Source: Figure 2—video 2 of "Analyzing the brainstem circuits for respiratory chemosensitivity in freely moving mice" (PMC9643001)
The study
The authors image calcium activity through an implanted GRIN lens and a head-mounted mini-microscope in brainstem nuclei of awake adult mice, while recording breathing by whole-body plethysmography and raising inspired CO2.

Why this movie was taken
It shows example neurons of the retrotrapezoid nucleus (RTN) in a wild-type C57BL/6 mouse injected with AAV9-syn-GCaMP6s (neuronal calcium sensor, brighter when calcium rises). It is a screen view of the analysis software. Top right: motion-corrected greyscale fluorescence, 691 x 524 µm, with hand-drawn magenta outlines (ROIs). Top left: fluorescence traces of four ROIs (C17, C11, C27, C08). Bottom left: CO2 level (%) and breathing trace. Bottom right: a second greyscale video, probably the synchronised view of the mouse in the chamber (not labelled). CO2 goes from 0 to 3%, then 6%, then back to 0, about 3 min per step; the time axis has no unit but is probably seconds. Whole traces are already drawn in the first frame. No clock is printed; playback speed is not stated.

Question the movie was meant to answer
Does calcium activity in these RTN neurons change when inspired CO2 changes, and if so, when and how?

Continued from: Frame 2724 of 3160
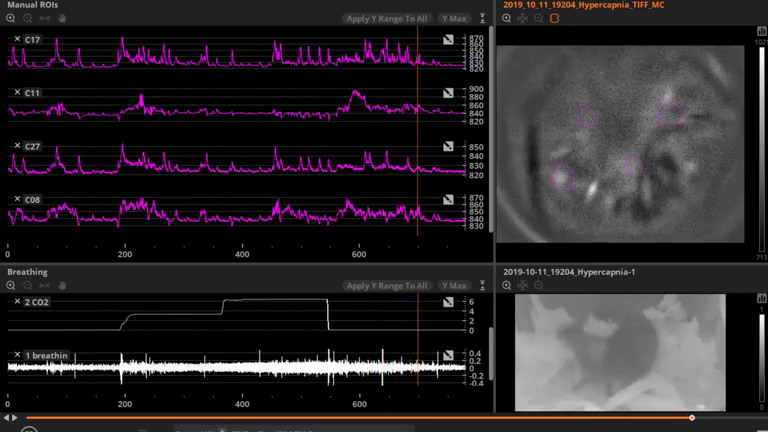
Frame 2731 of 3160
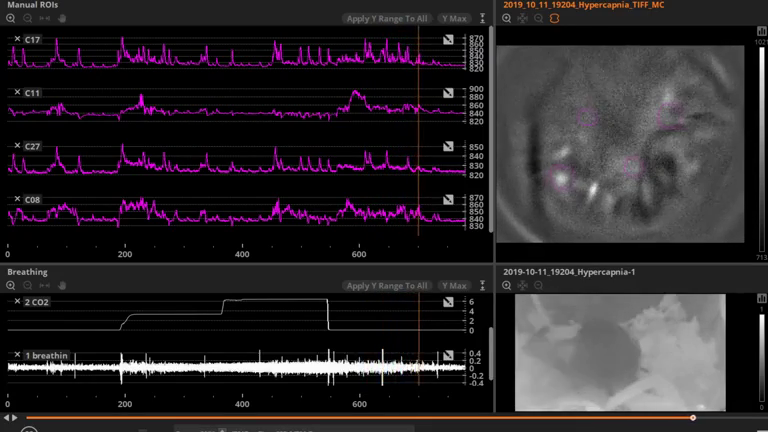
The recurring group stays silent as the mouse swings its head and shifts its rounded body in room air, so this movement does not recruit it either. Between about 699 and 701 the probable head-mounted microscope moves from over the body to its side. Neither the cell beside C08 nor the second streak flares, and C17 and C27 show no large transient.

What does change can be explained by tissue displacement or focus as easily as by firing. C11 becomes smaller, sharper and off-centre in its outline, and its trace ticks up near 700, just as the elongated profile and dark structures sharpen and the patch beyond those structures weakens. C11's neighbour also brightens without a group burst. That makes the active-dendrite reading of the streaks near 681 less secure, although a brief local calcium rise remains possible. Small C11 or C08 changes around this moment are therefore weak evidence of altered firing.

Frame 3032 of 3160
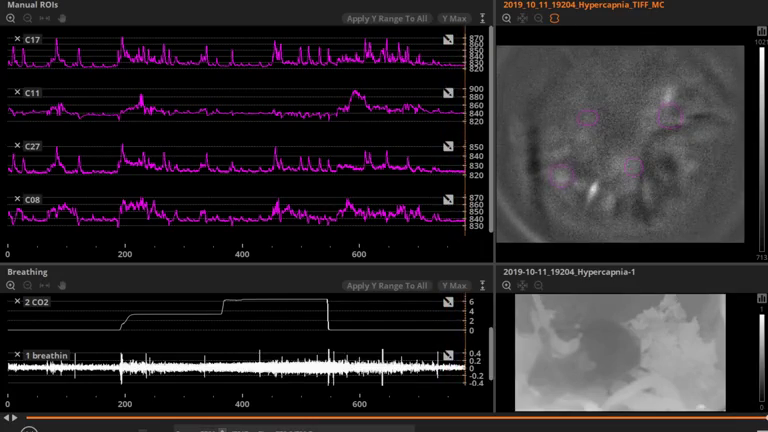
The recorded neurons settle back to a quiet room-air state as the mouse comes to rest, which again links their activity more closely to behavioural state than to inspired CO2. The animal repositions until about 740, then holds one rounded posture to the end of the record, near 780, with small breathing. C17 and C27 stay near baseline. C08 falls from its raised level soon after 701, makes two small bumps around 725 to 735, close to a sharp breathing deflection and a small shift of the body, and then lies flat. A brief arousal or sigh could drive these bumps, though movement could too.

C11 also falls, from its small peak near 700 to baseline by about 720, and in the image the outlined neuron nearest the elongated profile dims to the faint cell body seen before CO2. Its raised level since about 565 was therefore extra calcium on top of modest resting fluorescence, and that has now decayed. The elongated profile's brightness, unchanged through the quiet, still fits strong expression or high resting calcium.

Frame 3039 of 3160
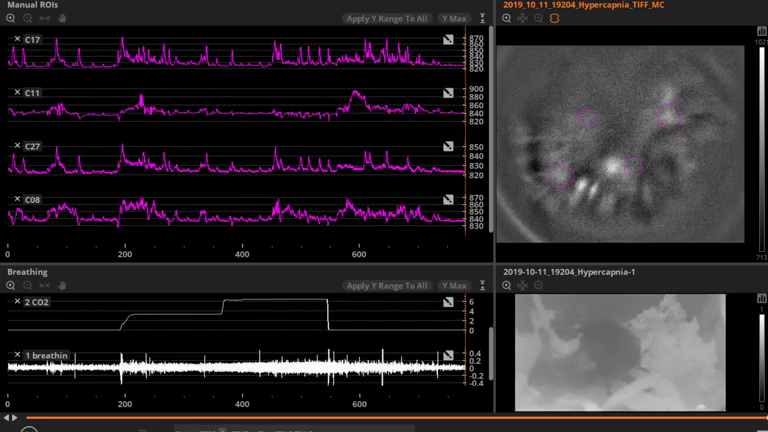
The recurring group appears to light up again at rest, but this is probably not a new burst. Within a few movie frames, the cell beside C08 and the second streak beside the elongated profile become bright, yet C17 and C27 end flat, the cursor stays at about 780, and the mouse and small breathing are unchanged. The dark structures and the area around C17 change in the same instant, and the pattern then holds perfectly steady. It is also nearly the same picture that opened the movie, when the cursor was at the end of the record too. The viewer has most likely switched to a stored or different fluorescence image once playback ended; a final burst missed by the traces is less likely.

The image does show the cell and both streaks bright together, as in the shared bursts of late 6% CO2 and near 616, which is consistent with their co-recruitment but adds nothing about CO2.

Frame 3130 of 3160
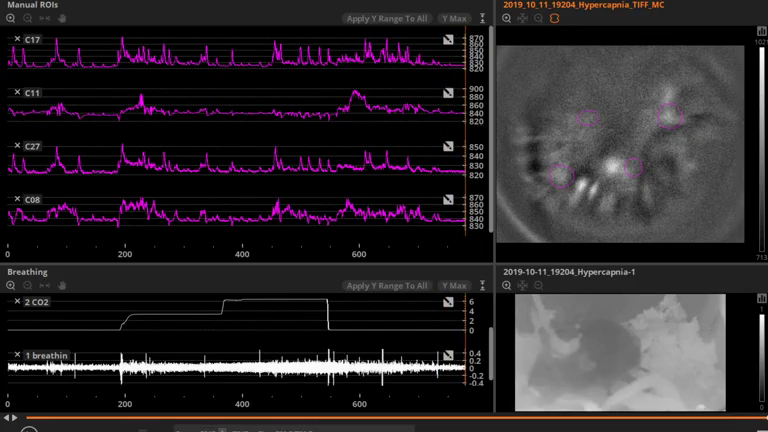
The neurons show no change here, and neither does the mouse: the cursor stays at about 780, and the cell beside C08 and both streaks keep the same brightness. At the movie's earlier pace this hold would span more than 20 time units, whereas the burst near 681 had mostly faded within about five. A real GCaMP6s transient should have decayed, so this supports a paused image and not a final burst.

The completed record therefore gives a mixed answer. Breathing enlarges most at 6% CO2, but none of the four traces follows the gas in a graded way. The shared group, including C17 and C27, bursts somewhat more often in CO2 (13 times in about 355 time units) than in room air (9 in about 425), yet reaches similar heights without it. C08 and especially C11 are raised early in 3% CO2, decline while it holds, and rise again after withdrawal. That resembles the adapting response with rebound described for RTN neurons in other work (PMC10773801), but behavioural state changes at the same times. One trial of four neurons cannot separate the two, or exclude graded chemosensory cells elsewhere in the nucleus.

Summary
RTN chemoreceptors, from other work, sense CO2-derived acid and drive breathing (PMC11376338); synapsin-driven GCaMP6s labels neurons generally, so cell type is unproven here. In room air, C17 and C27 fire shared transients near 10, 25, 82 and 120 (axis probably in seconds), and C11 and C08 rise modestly around the mouse's movement near 80. A shared burst near 187 just precedes the CO2 rise and the mouse's movement, both near 190. At 3% CO2 all four become active as the mouse rouses: C17 and C27 peak near 195, C11 peaks near 227, and C08 stays raised until about 250. All then quieten, apart from brief shared bursts. The step to 6% (about 365) evokes no prompt flare, although breathing enlarges. C17, C27 and C08 climb near 455, just after the mouse turns, and C17 and C27 then fire repeatedly while C11 stays low. After withdrawal (about 547), C08 peaks near 580, C11 reaches its maximum near 592, and shared bursts recur until about 681. All quieten as the mouse rests. The opening and closing holds (to about frame 92, and from 3039) show a paused fluorescence image, not a burst.

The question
The movie answers this partly. Calcium activity does change around CO2 transitions, but no trace follows CO2 level. All four neurons are active at 3% onset (frames 876 and 946), then settle while CO2 holds (frame 1086). The 6% step evokes only delayed activity, near 455, without C11 (frame 1870). C11 and C08 rise after withdrawal (frames 2262 and 2416). C11, and less cleanly C08, therefore resemble the adapting response with rebound known from other RTN recordings (PMC10773801), whereas C17 and C27 fire with or without CO2 (frame 2724), somewhat more often with it: 13 shared bursts in about 355 time units against 9 in about 425. In the study's GFP-only control movie, traces mainly dip briefly, by up to about 10 units, and rise by only about 3, whereas C17 rises by about 45 and C11 by about 55; displacement alone is unlikely to make the large transients. Arousal and the gas switch still coincide with several changes, so one trial cannot establish that CO2 caused them.

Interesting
1. C11 peaks after the first CO2 rise, stays low at 6%, and rises highest after withdrawal, brightening while the mouse is nearly still. It may respond to changes in CO2 and rebound, or be released from inhibition. Confidence is moderate. Repeated steps in varied order, with air-switch controls and arousal monitored by EEG, would test this.

2. An unoutlined cell near C08 and another beside the elongated profile flare with C17 and C27 in 22 bursts, including near 10, 25, 120 and 681 without a body turn. They may share synaptic input tied to sniffing, sighs or arousal. C17's glow is a compact spot about 200 µm away, so I am fairly confident it is a separate neuron; C27's is faint and diffuse and may be partly scattered light. C08's sharp dips coincide with many of these flares and probably come from the dark surround of its bright neighbour. Neuropil-corrected extraction, aligned to individual breaths and behaviour, would help.

3. Breathing enlarges at 6% while these neurons are mostly quiet for about 90 time units. Other chemosensory cells could provide the drive. The mismatch is clear, its cause is not. Phox2b-restricted GCaMP imaging and silencing, alongside a calcium-insensitive reference fluorophore to detect displacement, would test it.

